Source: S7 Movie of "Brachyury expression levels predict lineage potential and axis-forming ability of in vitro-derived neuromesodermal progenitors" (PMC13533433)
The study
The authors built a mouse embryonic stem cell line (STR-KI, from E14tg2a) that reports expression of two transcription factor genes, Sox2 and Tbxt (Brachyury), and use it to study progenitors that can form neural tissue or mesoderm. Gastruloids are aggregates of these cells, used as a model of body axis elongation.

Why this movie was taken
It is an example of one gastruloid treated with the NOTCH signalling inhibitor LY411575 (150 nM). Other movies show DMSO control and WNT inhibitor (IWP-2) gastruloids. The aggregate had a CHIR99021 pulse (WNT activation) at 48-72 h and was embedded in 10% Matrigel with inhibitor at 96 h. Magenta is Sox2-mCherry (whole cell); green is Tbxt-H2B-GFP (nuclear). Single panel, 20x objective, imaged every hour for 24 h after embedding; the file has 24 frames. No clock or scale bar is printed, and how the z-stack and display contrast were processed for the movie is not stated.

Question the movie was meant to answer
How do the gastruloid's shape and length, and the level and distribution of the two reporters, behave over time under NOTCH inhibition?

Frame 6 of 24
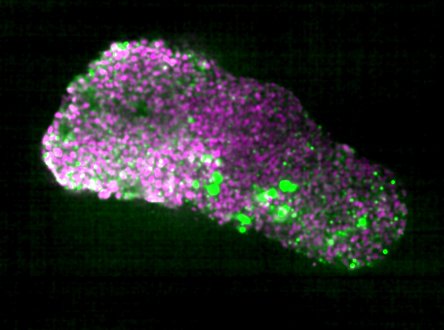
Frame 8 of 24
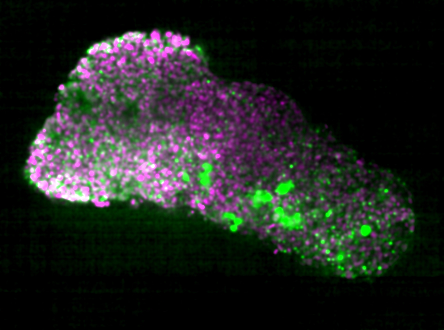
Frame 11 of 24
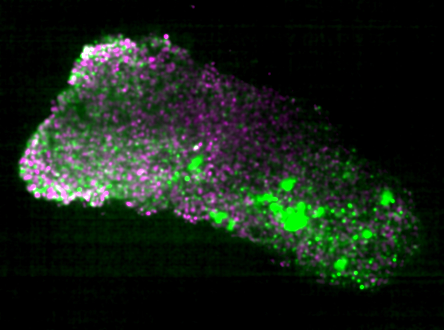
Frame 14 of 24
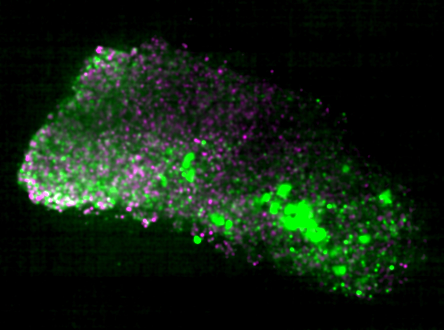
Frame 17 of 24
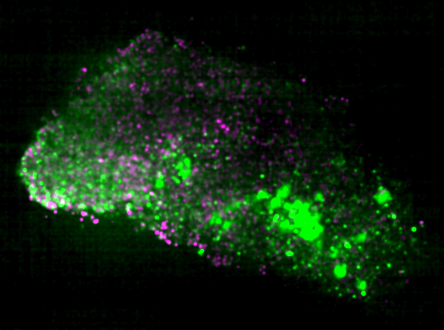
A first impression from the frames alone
Cap uncouples the two reporters: Sox2 collapses while Tbxt stays high, with no extension. Seen: the cap starts as a strongly Sox2-Tbxt overlapping region and ends as a field of Tbxt-bright nuclei with only a thin Sox2 rim. My measurements in the earlier notes put the loss from frame 11 at nearly 80% of displayed Sox2 against about a tenth of Tbxt. Sox2 at the cap/mid-body border falls far less over the same hours, which argues against uniform bleaching. Inference: without NOTCH, candidate neuromesodermal progenitors may leave the double-positive state toward mesoderm, or stay in the cap as a Tbxt-high population that does not drive extension. This is unexpected, because NOTCH inhibition in human progenitors was reported to shift the balance the other way. Known alternative: stable H2B-GFP outlasts Tbxt transcription, so the cap may be losing both genes with only Sox2 loss visible.

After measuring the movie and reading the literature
Sox2 fades from tip while Tbxt reporter persists
In the one filmed mouse gastruloid given a NOTCH blocker, the Tbxt-rich end stops lengthening after about frame 7 and loses most of its Sox2 reporter light while the long-lived Tbxt reporter stays bright, the opposite of the average Sox2 rise the paper describes, but Sox2 fades across the whole gastruloid and neither the cause nor a fate switch was tested.

What would decide this could not be done: no Sox2, Tbxt or Tbx6 staining, no tracked cells, no z-stack, no second LY gastruloid, and Fig 4 could not be opened. What follows is one treated gastruloid against one control.

The observation stands. From frame 6 to 24 displayed Sox2 in the Tbxt-rich broad end falls from 147 to 25 while Tbxt goes from 124 to 111. Tbxt-bright spots with Sox2-positive surroundings fall from about 57 of 58 at frame 11 to 15 of 74 at frame 24; in the DMSO tip it is 58 of 58. Length stops increasing after frame 7.

Several measurements cut against the first reader's account. The far body loses 81% of its Sox2 from frames 10-12, more than the cap (68-76%); only the border is spared (41%). Pixel correlation between reporters falls further in DMSO (0.72 to 0.15) than here (0.71 to 0.33). Behind the DMSO tip Sox2 falls 46% and Tbxt 11%, so the same order occurs normally. The WNT-inhibited tip shows an intermediate loss (55%), so nothing points to NOTCH specifically. In absolute units the whole tip region loses 74 against 60 in DMSO. What does differ is that DMSO keeps a Sox2-bright tip edge (-19%) and this gastruloid does not (-73%).

Bleaching alone is unlikely, given the control edge under the same stated exposure and sharp green nuclei in the cap. Unknown display scaling, clipped black and early saturation make percentages unreliable.

My best reading, at about even odds, is failure to maintain the Sox2-high tip state. Whether Tbxt is still transcribed is untested: H2B-GFP is durable and both genes could be off. The authors' rebuttal, GFP falling within 3 h, rests on differences from DMSO; in these movies part of that is GFP rising in the control (97 to 118) while the treated cap falls (157 to 124).

The paper reports the growth slowdown and relative Tbxt fall but says NMP-region Sox2 rises over control after 10-15 h across 38 LY gastruloids. This example shows the reverse. Its pole rule at 10 h would flip to the narrow end on these pixels, which may not hold in the raw projections. Human progenitors under DAPT also gain SOX2; Sox2 loss with Bra kept is the known mesodermal route in quail.

So: a mismatch between one example and a stated mean, of a known kind, cause unknown. Reanalysis of the 38 LY stacks in absolute units, with staining, would decide it.

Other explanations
1. H2B-GFP persistence with both genes switched off: about 30% as the whole story. For: reporter design; growth has stopped, so little dilution (inference); reviewer 1 raised stability. Against: the authors say Tbxt-GFP falls within 3 h, but that is a difference from DMSO; here LY cap GFP falls 157 to 124 over f1-6 while DMSO tip GFP rises 97 to 118, so a relative fall needs little decay.
2. Photobleaching, display scaling or focus: about 12% as main cause. Against: under the same stated exposure the DMSO tip edge loses only 19%; GFP nuclei stay sharp in the same cap; tissue attenuation should hit green more; bright red cells remain at f24. For: Sox2 declines in all three movies, clipped black level, unknown per-movie scaling.
3. Sox2 cells left the displayed plane: about 5%. Projection type is not stated; GFP and shape are stable, but other cells could be in view. Needs the z-stack; not testable.
4. Individual variation or declining health of this large gastruloid (dark core in bright field): cannot be excluded with n = 1 and may add to any of the above.

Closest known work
Nearest: PMC13533433 (source; passages read): same system; Tbxt fall and relative Sox2 rise, opposite to this movie for Sox2. PMC10911136 (opened): DAPT in human ES-derived NMPs lowers TBXT and TBX6 and raises SOX2 (qPCR and protein); same pathway, opposite sign, but human, 2D, and inhibitor present during induction. PMC8492064 (opened): in quail, mesodermal cells downregulate Sox2 and keep Bra; same state change, no NOTCH test in the passages read. Not opened: PMC4798969, PMC5425255. What is left as new: only that one example LY gastruloid loses displayed Sox2 at a Tbxt-reporter-positive tip, against the paper's stated average. Five searches returned no title or abstract describing this.

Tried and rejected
Rejected: cap-specific Sox2 loss (remote body loses more); strict uncoupling unique to LY (DMSO correlation falls further; LY rank correlation 0.53 at f24); a strong late Sox2 rim (31 vs 20-26); uniform bleaching as sole cause (DMSO tip edge -19%); no extension over the whole movie (it extends to f7). Not completed: the IWP-2 spot count failed with a script error and the call budget did not allow a rerun. IWP-2 late masks shrink as the signal dims (area 50,024 to 21,342 px), so its regional numbers are approximate.

